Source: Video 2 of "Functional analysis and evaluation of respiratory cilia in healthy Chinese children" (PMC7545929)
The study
The authors brush the inferior nasal turbinate of healthy Chinese children and adult volunteers in Hong Kong, and measure ciliary beat frequency, beat pattern and ultrastructure to set reference ranges that help in diagnosing primary ciliary dyskinesia.

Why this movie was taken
It is one of the example recordings for the beat-pattern assessment, from one subject (age not given). It shows a living piece of brushed ciliated nasal epithelium in culture medium, in a slide chamber at 37 °C, seen with a ×100 interference contrast lens. There is no stain or fluorescent marker; grey levels are optical contrast only. Single panel, probably the side-view profile, though the caption does not say so. Recorded at 500 frames per second; how far playback is slowed is not stated. The text at the top is a fixed file label with recording date and frame rate, not a running clock. No scale bar.

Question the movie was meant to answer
Do the cilia along the epithelial edge move, and if so how, and is this the same everywhere along the edge?

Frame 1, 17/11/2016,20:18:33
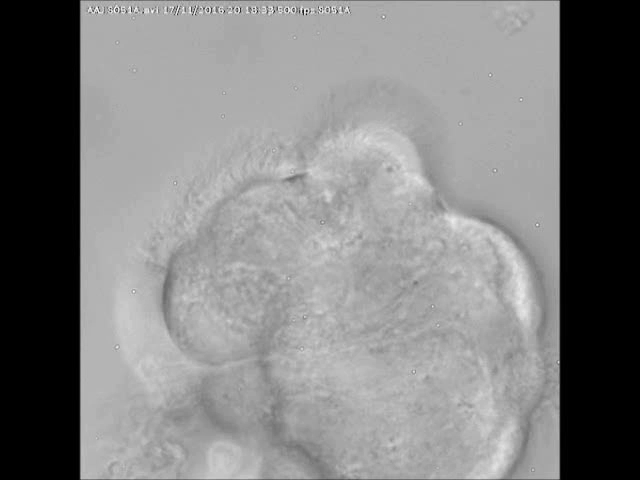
This is a living scrap of nasal airway lining, torn loose by the brush and now rounded into lobes. In such epithelium, each ciliated cell normally carries a couple of hundred motile cilia on its apical face. Within each cilium, dynein arms burn ATP to slide the nine outer microtubule doublets past one another, and the structures tying the doublets together turn that sliding into bending. A fast forward stroke and a slower, curled recovery stroke, slightly out of step between neighbours, push mucus along. Healthy nasal cilia beat roughly 10 times a second or more near body temperature, so 500 frames per second should give dozens of images per cycle, enough to tell a full sweep from a stiff, flickering or absent beat.

The ciliated cells still hold a dense fringe along the upper-left lobe, where fine individual shafts stand out from the surface, and a hazier fringe caps the neighbouring dome. The haze probably reflects cilia lying out of focus. The right-hand lobe shows a smooth border with no clear cilia; it may be non-ciliated cells, a torn non-apical face, or cilia out of the focal plane. The ciliated lobes look intact, but one frame cannot show whether their cilia beat.

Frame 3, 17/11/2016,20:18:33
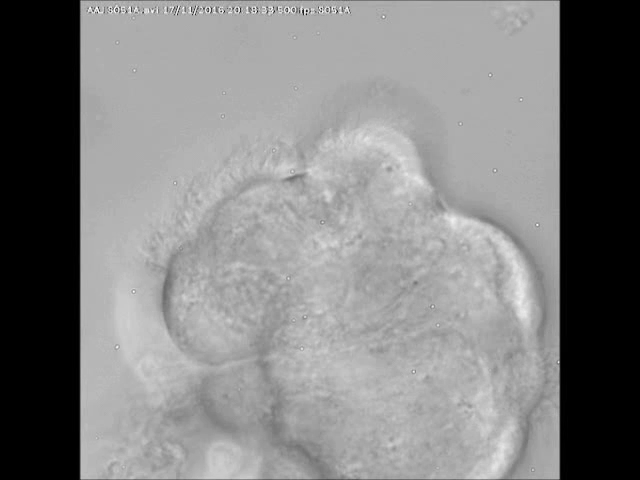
The cilia have not yet made a stroke we can recognise. Along the upper-left lobe, the shafts keep nearly the same lean and spacing; the small differences in texture, there and in the fringe over the dome, are too close to compression noise to call bending. The cell bodies and apical border stay put, so nothing is shifting the tissue as a whole.

That is not evidence of immotility. If these are consecutive recorded images, only about 4 milliseconds have passed, roughly one twenty-fifth of a cycle at 10 beats per second. Dynein-driven sliding would then have changed the bend only a little, especially in cilia that are in the slower recovery stroke or pausing before the next one. Stiff or stationary cilia would look the same, so telling them apart needs the same shafts followed through a whole cycle. The smooth right-hand lobe still shows no clear cilia.

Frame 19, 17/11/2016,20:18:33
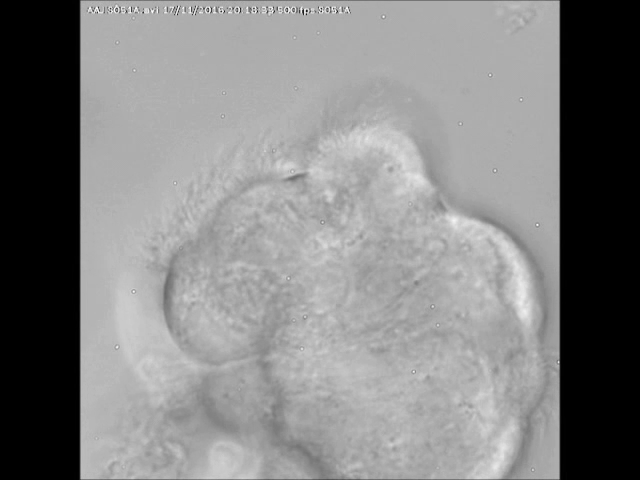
The cilia are beating. Shafts on both ciliated lobes change posture much more than the cells beneath them shift, so the cilia are bending themselves rather than being carried by tissue movement. On the dome, the shafts first stretch out in long streaks leaning toward the right-hand lobe, then draw back into a shorter, hazier fringe and end more upright. Beside the notch, shafts on the upper-left lobe become long and distinct, blur, then reappear as thin, extended shafts. At that lobe's far end, away from the dome, the short splayed tufts keep almost the same shape and place.

This took about 30 milliseconds, perhaps a third of a cycle at 10 beats per second. Dynein-driven sliding is probably carrying the beating cilia through an extended lean and a more folded return, but I cannot yet say which is the effective stroke. This weakens the stationary-cilia explanation near the notch and on the dome. The far-end cilia could be stiff, or pausing within a cycle.

The right-hand lobe's upper border stays smooth, but a few fine hair-like shafts project from its lower flank, so that lobe may not be entirely bare.

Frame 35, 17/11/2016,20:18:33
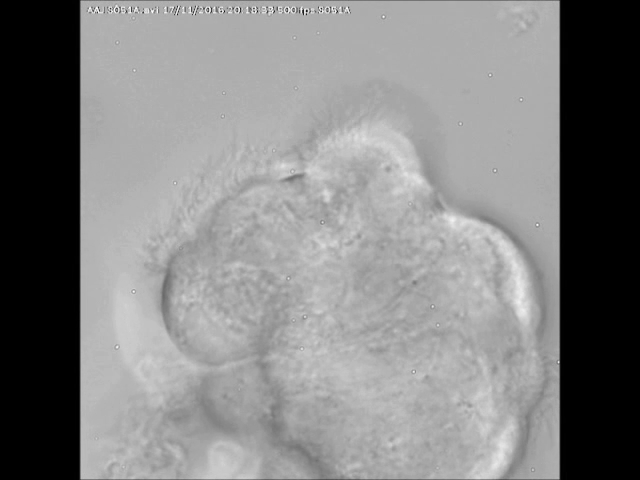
The dome's cilia are coming round to the start of their beat. For most of the interval the shafts are fanned, and those on the notch-facing flank bend back toward the notch. Near the end the crest shafts straighten and begin to form long streaks leaning toward the right-hand lobe, the posture they held at their first extension about 60 milliseconds ago. One beat on the dome may therefore take roughly that long, although I cannot follow one cilium throughout. Recurring extension makes rigid, motionless axonemes unlikely there.

The upper-left lobe's cilia near the notch change from long, aligned shafts into a more compact fringe with some curved shafts, so they are probably bending back in a different phase from the dome. The far-end tufts still show almost no change of shape.

The whole fragment also moves, most strongly at the dome: it shifts slightly toward the right-hand side, then swings back past its starting place. Ciliary force may be tugging this loose tissue, though fluid movement is possible. The cilia change shape relative to their own cells by much more. The right-hand lobe's upper border shows no beating.

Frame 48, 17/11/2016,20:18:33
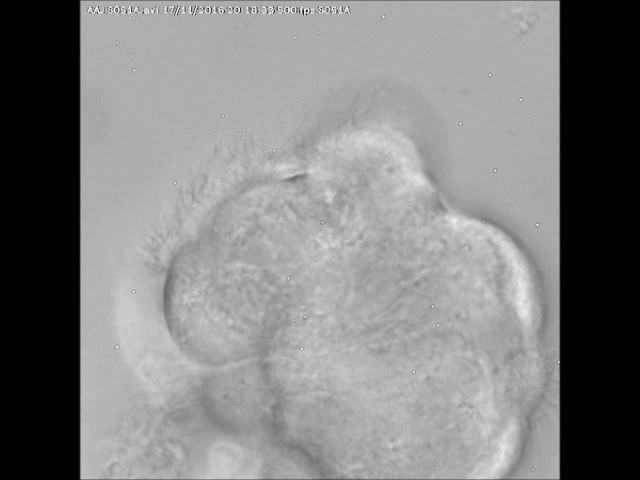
The two ciliated lobes are beating out of step. On the dome, the cilia extend into streaks leaning toward the right-hand lobe, then draw down into a short, hazy fringe, repeating the extend-and-fold sequence seen near the start. The upper-left lobe's cilia go the other way: from a compact, curved fringe they straighten into small tufts of distinct shafts that stand more upright. Neighbouring cilia within a tuft hold a similar posture, which fits the local hydrodynamic coupling known from other ciliated epithelia, but I cannot trace a travelling wave here.

Activity fades along the upper-left lobe with distance from the notch: the far-end tufts again keep their shape while the others rearrange.

The whole fragment moves back toward the right-hand side, reversing its last shift. Rocking of this kind favours beating cilia tugging the loose tissue over steady fluid drift. The hair-like shafts on the right-hand lobe's lower flank swing too, so they are probably motile cilia. That lobe's upper border remains smooth, with no beating seen.

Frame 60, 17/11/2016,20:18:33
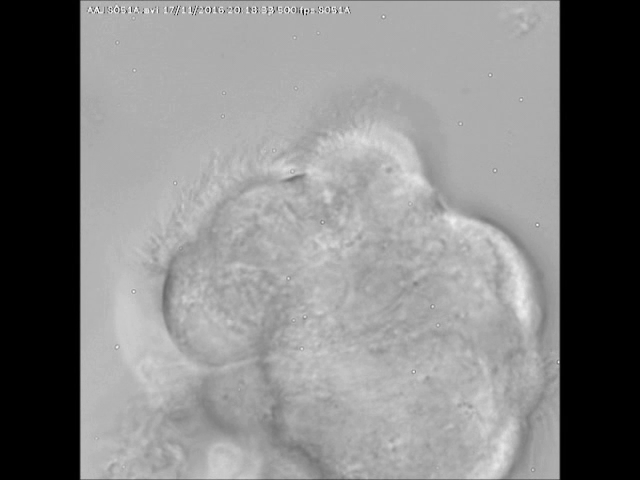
The dome's cilia go through another extend-and-fold sequence, and their sweep now shows in the notch as well. They lengthen from a hazy fringe into separate streaks leaning toward the right-hand lobe, then settle into a short, upright row. As this happens, a curved bundle appears across the notch and stays to the end of the interval. It is probably cilia on the dome's flank bending back together, though its roots are hidden; a similar backward bend crossed this flank roughly 50 milliseconds earlier. The upper-left lobe's distinct tufts become shorter and more compact, so its cilia are probably folding back.

About 120 milliseconds have passed in all. That is time for one or two beats at the usual rate, so the dome's postures do not each represent a separate beat. Some of the faster changes are probably neighbouring cilia passing through focus at different phases.

The fragment first continues toward the right-hand side and then turns back, which supports rocking. Shafts on the right-hand lobe's lower flank draw in close to the tissue, while its upper border remains smooth.

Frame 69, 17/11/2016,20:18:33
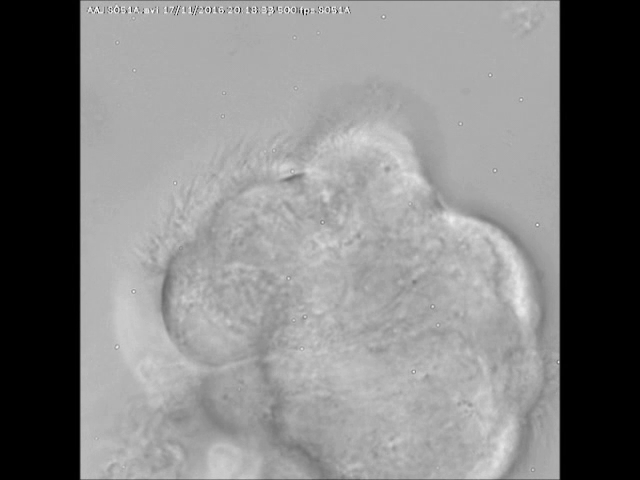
The upper-left lobe's cilia are unfolding from their compact posture and rising together. Between the notch and the middle of the lobe, the short fringe lengthens into slender, nearly parallel shafts leaning toward the dome. The change from folded to long shafts argues against stiff axonemes here. It took about 16 milliseconds, plausible for part of a single stroke. The direction of the effective stroke is still unclear.

Cilia at the lobe's far end keep their short, splayed tufts. They have held nearly the same shape for about 140 milliseconds, longer than a usual beat, so a mere phase difference no longer explains them. They are probably stiff or immotile, and sway only slightly. They remain distinct, so loss of focus is a weaker explanation.

The curved bundle across the notch fades, so it was a passing bend rather than a lasting posture. The dome's upright row softens into haze with a few faint streaks beyond it. The whole fragment continues its swing away from the right-hand side, and the right-hand lobe's upper border still shows no beating.

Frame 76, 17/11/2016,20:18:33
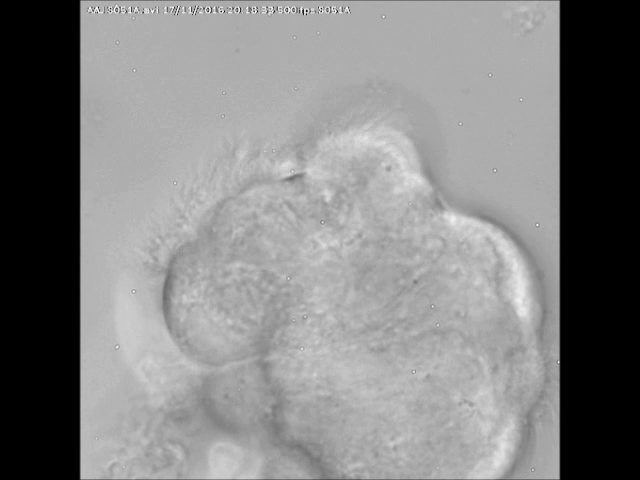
The two ciliated lobes trade postures again. The upper-left lobe's cilia leave their long, parallel lean toward the dome: the shafts shorten and lose their even spacing, and a bundle then stands up from the middle of the lobe. Cilia at its far end keep their short tufts and take no part in this. Meanwhile the dome's cilia stay folded in haze for most of the interval, then rise late into separate streaks leaning toward the right-hand lobe. This quick extension after a longer folded phase fits a fast effective stroke after a slower recovery, so that lean is possibly the dome's effective direction, though out-of-focus cilia could make folding look longer.

The fragment turns and shifts back toward the right-hand side, with all its lobes moving together and the dome moving most. The whole piece is therefore rocking, rather than the ciliated lobes moving against the right-hand lobe. The right-hand lobe's upper border still shows no beating.

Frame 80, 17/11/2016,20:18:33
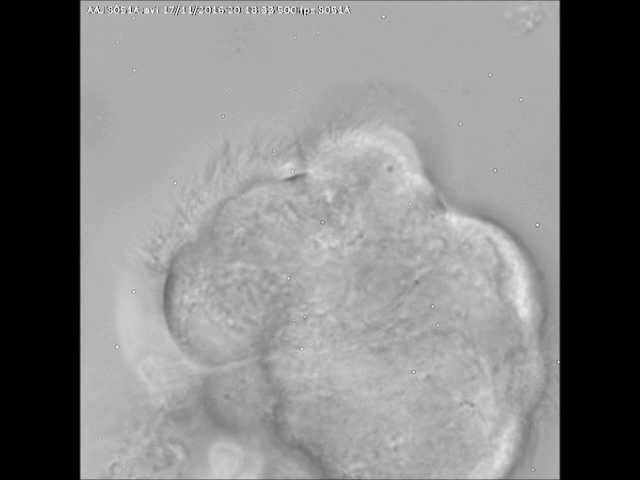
The dome's cilia have left their extended lean. Their long streaks toward the right-hand lobe persist at first, then give way within a few images to a short, more upright row. On the upper-left lobe, the mid-lobe bundle loosens into several separate tufts with distinct shafts, and a thin upright shaft appears beside the notch. Small groups of neighbouring cilia are therefore probably bending together, each at a slightly different phase. The far end keeps its short, splayed tufts with little change.

This took about 8 milliseconds, so the dome's withdrawal looks about as quick as its extension. That weakens my claim that the lean toward the right-hand lobe is the effective direction; cilia moving out of focus could also shorten the streaks. The fragment continues its shift toward the right-hand side, as expected partway through a rocking swing. The right-hand lobe's upper border still shows no beating.

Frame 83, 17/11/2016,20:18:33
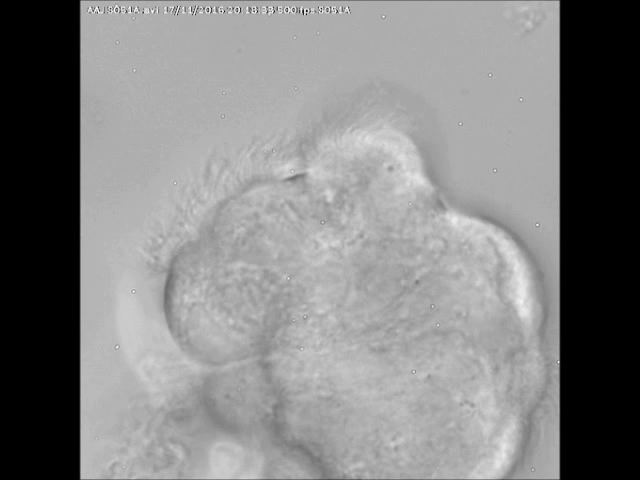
The upper-left lobe's cilia next to the notch swing toward the dome together. The loose tufts and the thin upright shaft there give way to slender, nearly parallel shafts leaning toward the dome. Most of this change comes in one step, after which the lean barely alters. Dynein-driven bending may have been quick and then slowed near the end of a swing, though a skipped image would look the same. The posture resembles this lobe's earlier parallel lean, but only about 25 milliseconds separate the two, too short for the same cilia to complete a beat. Neighbouring cilia at a different phase have probably moved into view. Those at the far end keep their short, splayed tufts and change little.

On the dome, the short row remains along the crest while faint streaks leaning toward the right-hand lobe extend beyond it. Only about 6 milliseconds passed, too short for the cilia that just withdrew to complete another cycle, so neighbours at a different phase are more likely here as well. The right-hand lobe's upper border still shows no beating.

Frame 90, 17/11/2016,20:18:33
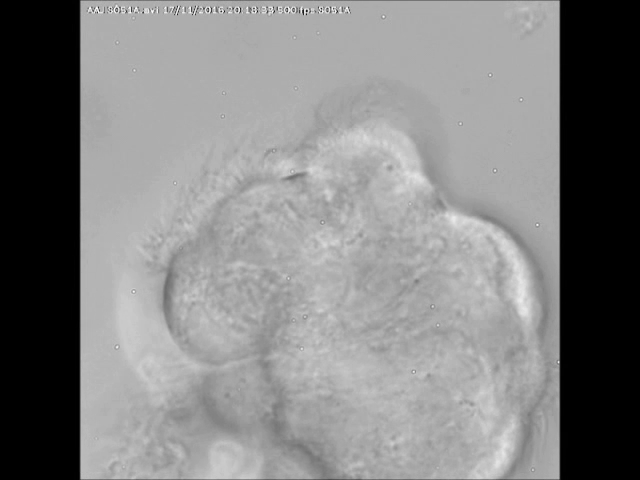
The upper-left lobe's cilia next to the notch finish their swing toward the dome and fold down. Their long, parallel shafts shorten over several images into a low, compact fringe. A thin, curved strand then lies across the notch and ends as a small hook close to the surface. Dynein-driven bending has probably curled these cilia over, as expected at the end of a stroke or early in recovery. Shafts tilting out of focus would also look shorter, but would not explain the hook. Farther along, mid-lobe shafts also lose length, while the far end's splayed tufts change little.

The dome's cilia gather late into a curved bundle on its notch-facing flank, replacing some of the streaks there. This resembles the earlier bundle across the notch, which I assigned to the dome; the upper-left lobe could have contributed to it.

If all images are shown, this took about 14 milliseconds. The tissue barely moves, so the cilia themselves are bending. The right-hand lobe's upper border still shows no beating.

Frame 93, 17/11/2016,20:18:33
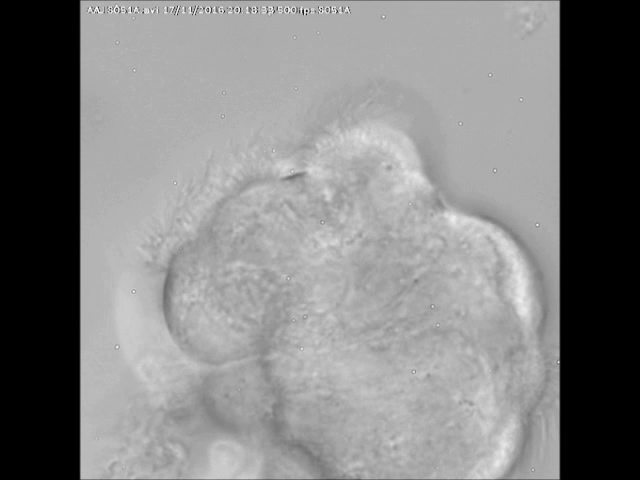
The cilia on both lobes leave their bent postures. On the upper-left lobe, the low fringe beside the notch and across the middle rises into separate tufts of straighter shafts, and the curved strand with its hook smears and then disappears. Cilia there have probably uncurled as dynein activity shifted to a different set of doublets, the switching thought to reverse a bend. On the dome, the curved bundle on the notch-facing flank gives way to short shafts along the crest, with faint streaks beyond. The bundle is gone slightly before the last trace of the hook, so the two are probably separate groups of cilia, one on each lobe.

The change is spread over three images, about 6 milliseconds. Unbending this fast is plausible for cilia turning from one phase of the beat to the next, and needs no break in the recording. The far-end tufts again change little, and the right-hand lobe's upper border still shows no beating.

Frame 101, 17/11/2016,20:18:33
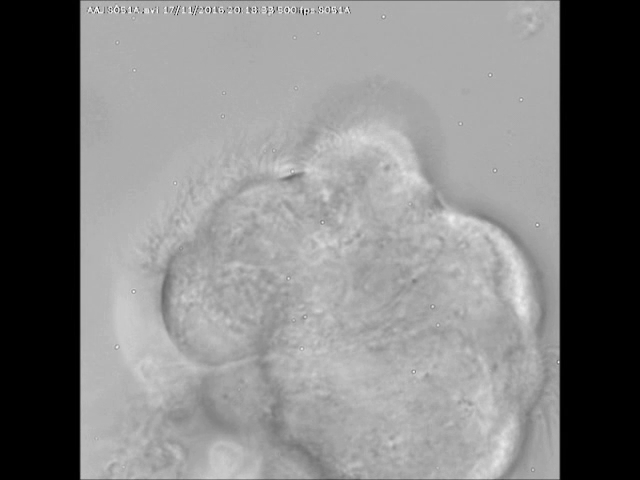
The upper-left lobe's cilia are partway through their return. From the notch to mid-lobe, the separate tufts lose their clumped look over several images and become finer, more evenly spaced shafts, with gently curved ones beside the notch leaning a little toward the dome. The shafts are still lower than in the earlier long, parallel lean, so the cycle has not closed. About 36 milliseconds have passed since that lean, roughly a third to a half of a beat at 10 to 15 per second, so a slow, low recovery phase is the likely reading.

On the dome, the streaks beyond the crest fade while short shafts on its notch-facing flank stay slanted back toward the notch. This is probably the folded part of the dome's beat, which has now recurred at spacings of about 60 milliseconds. The far-end tufts again change little. Having stayed nearly still while neighbours went through more than one cycle, they are probably stiff rather than out of phase.

Shafts on the right-hand lobe's lower flank swing outward as long, curved strands, so those cilia are motile. That lobe's upper border shows no beating.

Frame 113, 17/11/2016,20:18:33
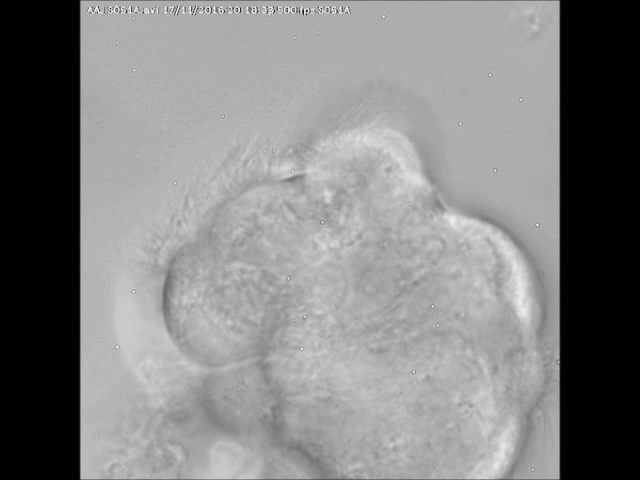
The upper-left lobe's cilia finish their low, folded phase and extend again, and the two phases differ in pace. From the notch to mid-lobe, the leaning shafts sink into a low, uneven fringe. A thin upright shaft and then a dark bundle stand up, and within a few more images long, nearly parallel shafts lean toward the dome. The fringe here had been low or folded for about 40 milliseconds, while this extension takes less than 10. A slow recovery followed by a quick extension fits a normal beat, so the dome-ward swing is probably this lobe's effective direction. Some 60 milliseconds have passed since the last long dome-ward lean, a plausible full beat at roughly 16 per second, though no single cilium was followed.

The dome's cilia also extend late, with streaks past the crest leaning toward the right-hand lobe. Both lobes finish extended, so my picture of them simply trading postures does not hold throughout; their phase relation probably drifts.

The far-end tufts change little. Shafts on the right-hand lobe's lower flank become fainter and straighter, while its upper border shows no beating.

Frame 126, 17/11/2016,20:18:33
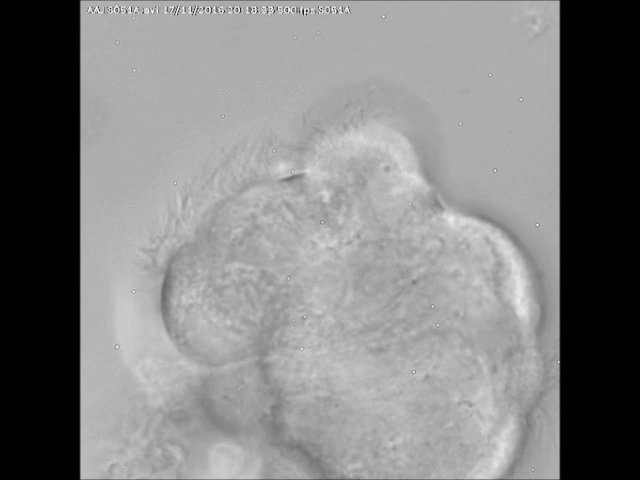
The upper-left lobe's cilia complete their swing toward the dome and begin to come back. Between the notch and mid-lobe, the long shafts lean over farther and gather into strands that lie low, their bent tips reaching toward the notch. Beside the notch they then rise into tall, gently curved shafts, while those in mid-lobe keep their dome-ward lean. This is probably the end of one stroke and the start of the return, not another whole beat: about 26 milliseconds is less than half a cycle at 15 per second. Bowed shafts after a straighter swing fit a bend starting near the base and moving outward.

The dome's cilia lose their streaks beyond the crest, pass through haze, and finish as short, distinct shafts on the notch-facing flank and crest. The lobes began extended together but end in different postures, supporting a drifting phase relation. The fragment swings away from the right-hand side once more, again most at the dome, as expected of rocking. The far-end tufts keep their splayed posture, and the right-hand lobe's upper border remains smooth.

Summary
Each ciliated cell bends many motile cilia: dynein arms slide microtubule doublets, and linkages turn sliding into bending. Healthy beating has a fast effective and a slower recovery stroke, which moves mucus.

In this scrap, the dome and the notch half of the upper-left lobe beat throughout, while the upper-left lobe's far end hardly moves. The label is fixed at 20:18:33. At 500 images per second the film lasts about a quarter-second; a faint lamp flicker every five images or so, as expected from 100 Hz mains light, suggests little was skipped, although some images repeat. In the first 4 ms no stroke was recognisable; over the next 30 ms the shafts clearly changed posture. The dome's cilia then extended toward the right-hand lobe and folded, with postures recurring about every 62-72 ms, or roughly 14-16 beats per second. Cilia from the notch to mid-lobe leaned toward the dome, folded low and extended again, with postures recurring about every 80-90 ms, or 11-13 per second. These are estimates from only two to four cycles. Other studies report about 9 to 12 Hz for healthy nasal cilia (PMC5364668, PMC8305583). Neighbours bent in small groups, and the lobes drifted in phase, as different rates would cause.

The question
Largely answered. The cilia move, but not everywhere. In the frames above, those beside the notch pass from a dense fringe through tufts and a raised bundle to long shafts leaning toward the dome, while the dome's cilia alternate between haze and distinct shafts. Along the upper-left lobe, movement falls away with distance from the notch, and the far-end tufts keep their shape for the whole recording, several times a normal stroke and about three beats of their neighbours, swaying only slightly. The edge is therefore mixed: beating cilia beside stiff or immotile ones. The right-hand lobe's upper border shows no cilia and no beating, but cilia on its lower flank swing out and back. One late sequence on the upper-left lobe, a long low phase followed by a quick extension, suggests a dome-ward effective stroke. That direction, and whether the full bend is normal, remain unproven because no single cilium could be followed.

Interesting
1. The far-end cilia of the upper-left lobe stay in short, splayed tufts. They remain distinct, so stiffness or immotility is more likely than loss of focus; small movement along the line of sight is still possible. Brushing damage is one candidate cause, since fresh samples often show dyskinesia from sampling injury, infection or inflammation (PMC7700393). Confidence in the difference is high, in its cause low. Filming other edges, and regrown cells in culture, would separate local damage from an inherited defect.

2. The whole fragment rocks about every 62-65 ms, most at the dome and at nearly the dome's own beat period. Cilia fixed to loose tissue probably push it as they push fluid, although chamber vibration remains possible. Confidence is moderate to high. ATP depletion or dynein inhibition should stop the rocking if cilia drive it.

3. A free clump of debris, well beyond the fragment, drifts away by about half the height of the ciliary fringe across the frames above, while fixed specks stay put. Its direction roughly matches the dome's extended lean, so cilia may be driving net flow; chamber drift is an equal possibility. Confidence in cilia-driven flow is low. Bead tracking around beating and stopped tissue would test it.

